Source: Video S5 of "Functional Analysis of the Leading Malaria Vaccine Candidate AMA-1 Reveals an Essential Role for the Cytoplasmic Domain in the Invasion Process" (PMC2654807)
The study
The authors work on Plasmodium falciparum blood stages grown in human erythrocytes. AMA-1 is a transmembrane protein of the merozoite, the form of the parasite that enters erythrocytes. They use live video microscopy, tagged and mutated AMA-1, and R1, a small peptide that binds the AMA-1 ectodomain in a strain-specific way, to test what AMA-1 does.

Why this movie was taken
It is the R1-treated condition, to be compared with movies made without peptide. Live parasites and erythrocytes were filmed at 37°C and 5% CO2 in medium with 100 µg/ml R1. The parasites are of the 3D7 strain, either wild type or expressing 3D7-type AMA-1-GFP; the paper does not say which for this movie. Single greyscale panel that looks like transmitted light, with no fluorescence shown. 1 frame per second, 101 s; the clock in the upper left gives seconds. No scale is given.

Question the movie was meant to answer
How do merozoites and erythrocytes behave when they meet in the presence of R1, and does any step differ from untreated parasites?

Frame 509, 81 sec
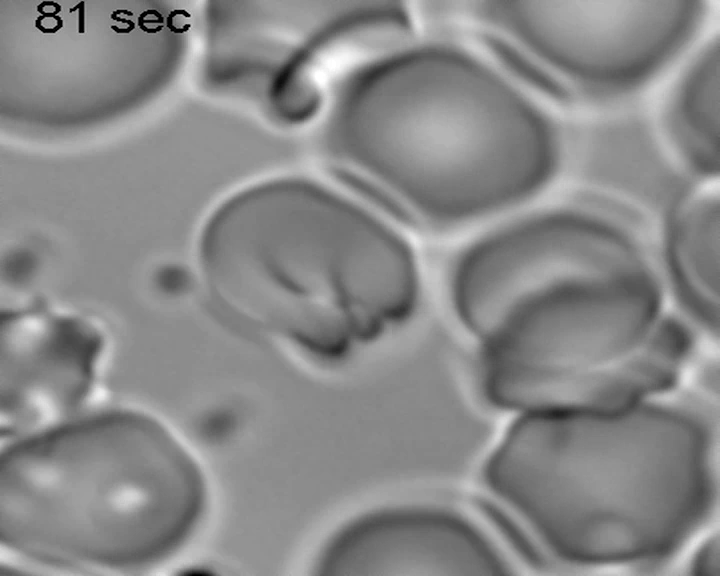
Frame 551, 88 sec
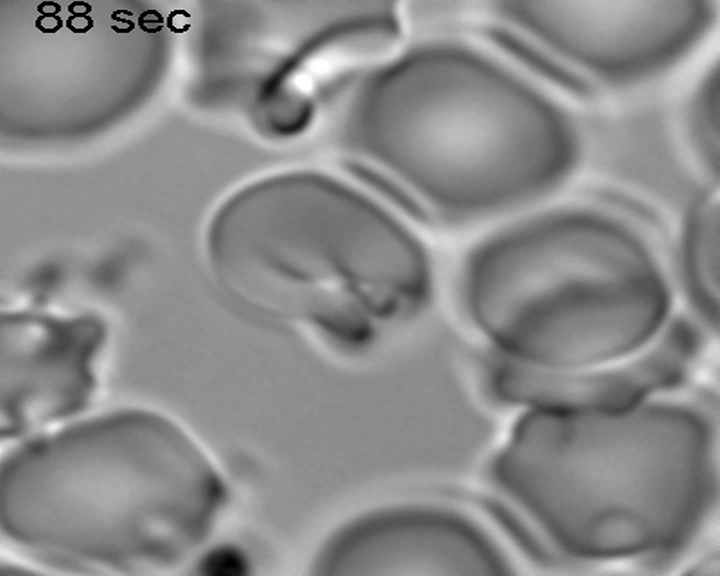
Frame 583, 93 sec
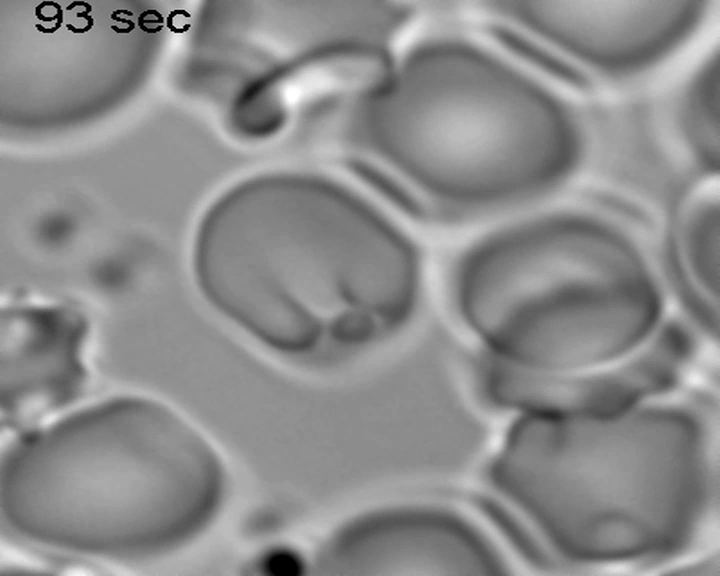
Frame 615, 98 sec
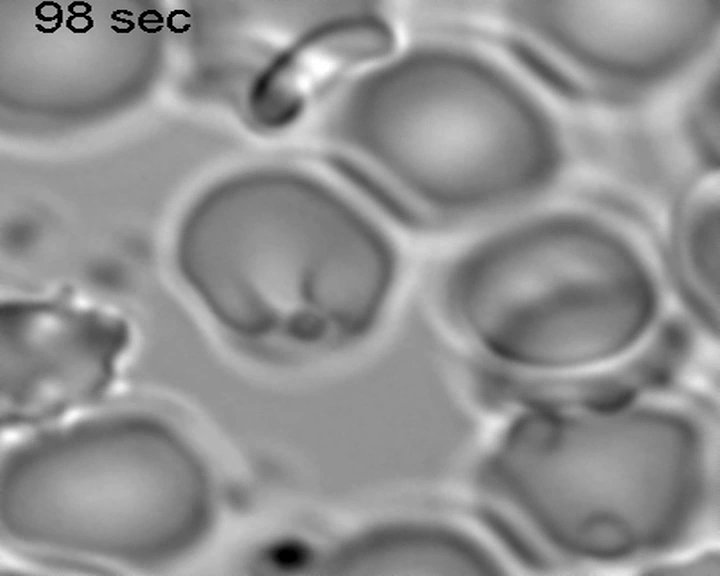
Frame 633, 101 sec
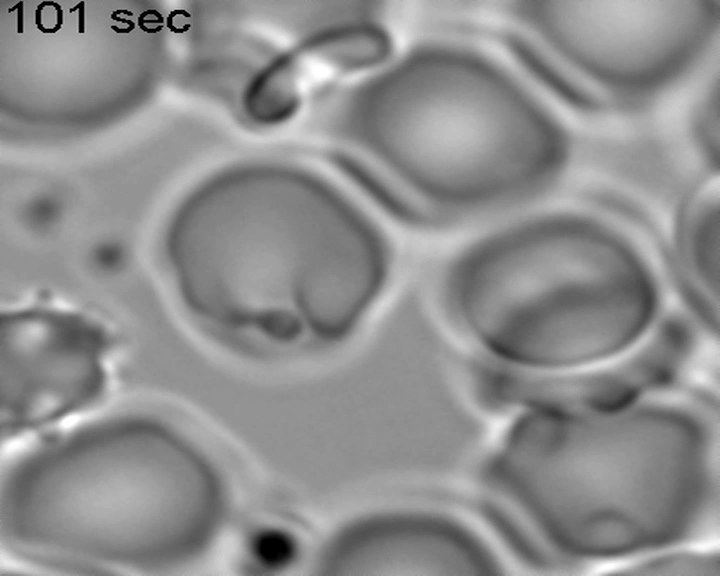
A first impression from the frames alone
The host snaps between two repeatable shapes instead of deforming gradually. Seen: the host holds a folded pose at 83-89 s, with a lobed pocket, long creases and a faint far rim. It is broad and fully rimmed at 92-93 s. At 95 s it returns to almost the same folded pose, with the same lobes, creases and faint rim, and by 97 s it is broad again. Inference: the erythrocyte may flip between two stable states, with a flap folded over a fixed contact or opened out. A small or intermittent parasite force could then give large, abrupt deformations, so deformation size would not directly report parasite force. Whole-cell tilting is the main alternative. Focus alone is unlikely, because neighbours at 95 s look much as they do at 93 and 97 s.

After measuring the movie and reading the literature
A gripped red cell folds, opens, refolds, opens
One red blood cell held by a malaria parasite that cannot get in folds up over several seconds, opens, looks almost the same folded way again for one second and reopens, but in-between shapes are visible, so jumping between two fixed states is not shown.

What could not be shown comes first. At one image per second, with a single return in a single cell, two stable states cannot be demonstrated. A test to separate true folding from tilting of the cell was inconclusive.

When R1 stops a merozoite from entering, the parasite stays attached and the erythrocyte wraps and creases around it. The first reader proposed that late in Video S5 this host snaps between two repeatable shapes.

The return is real, in 1 of 3 folded R1 hosts measured. At 95 s the host looks much as it did at 82-90 s, with the same pocket, creases and faint lower rim. That image matches earlier folded images at 0.92-0.95 but the broad image two seconds before at 0.61; the broad images on either side match at 0.91. The frame is in its right place, because the rest of the field best matches the adjacent seconds. Focus of the whole field does not explain it, because only the host's lower rim fades. A simpler drop-and-return score gave 0.29, but an unfolded cell in this movie scored 0.20 and an unfolded untreated cell 0.27, so I do not rely on it.

'Instead of deforming gradually' is wrong for the first fold. Between 77 and 83 s the lower rim's contrast falls 92, 91, 79, 59, 32, 13, 12, and a fold score climbs in step. The images at 91 and 94 s lie between the poses, and the broad pose keeps changing to 101 s. Two measurements lean the other way: 95 to 96 s has no intermediate image, and 86-90 s is a plateau.

The simplest reading is graded elastic folding and opening around one anchor, with an unknown share of tilt. That a fixed anchor makes refolding look alike is inference, and the driver is untested. Tilt remains a serious rival: a tilted, blurred broad image matches 95 s as well as one folded image does (0.81 each), though not as well as another (0.91).

It does not repeat in two folded S7 hosts. S6 is the same event cut at 91 s, and Figs 2C, S5 and S6 do not show it. No untreated sustained fold was available, so nothing can be said about R1 as cause.

The paper already mentions oscillatory deformation and strong force under R1. PMC4344246, the nearest paper opened, reports deformation in multiple waves and unaltered deformation under R1. What is left is one neat refolding in one cell.

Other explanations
Mainly whole-cell tilt or rocking of one already folded cell (about 25%). For: the lower-left rim fades more than it moves (60-67 vs 68-70 px), the merozoite's contrast changes, and the tilt model matches 95 s as well as one folded frame does. Against: it does poorly for 88 s (0.70), and the pocket and notch change shape.
Two-state snap (about 7%). For: 95 to 96 s abrupt; plateau at 86-90 s; similar pose on return. Against: 6 s graded first fold; intermediates at 91 and 94 s; drifting broad pose; one single-image return; 0 of 2 hosts in S7.
Focus or misplaced frame (under 3%): checks.
Driver: intermittent parasite pull, passive adhesion and elasticity, or drift of touching neighbours cannot be told apart.

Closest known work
Nearest opened: PMC4344246: deformation lasts from a fraction of a second to several seconds and 'can occur in multiple waves'; R1 deformation scores are similar to untreated; score 3 includes distortion of distant cell borders. Same kind of event; it does not, in the passages read, describe return to one pose. Left as new: one near-identical late refolding in one R1 host.
PMC2654807 (source, opened): oscillatory deformation and R1 forceful wrapping.
PMC7269671 (opened): simulations where passive stochastic adhesion gives dynamic deformation; no two-state host in the passages read.
PMC6148197 (opened): Babesia merozoites fold, flip and rotate erythrocytes; different parasite.
PMC10721198, PMC4184798 (abstract openings only): wrapping and tension. Searches on bistability and snap-through gave no malaria case.

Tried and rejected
Misplaced frame and global focus: rejected. Drop-and-return score as proof: rejected as unspecific (0.20 left cell, 0.27 S2 false positive). Linear folded-to-broad projection put 95 s at 0.54, not 0, with residual 0.74, so without rotation the return looks much weaker. Tilt model: did not exclude tilt. Bottom-rim radius was unreliable when the rim was faint. First S7 run gave no output; redone at lower resolution. S4 and S2 measured only in the windows stated.

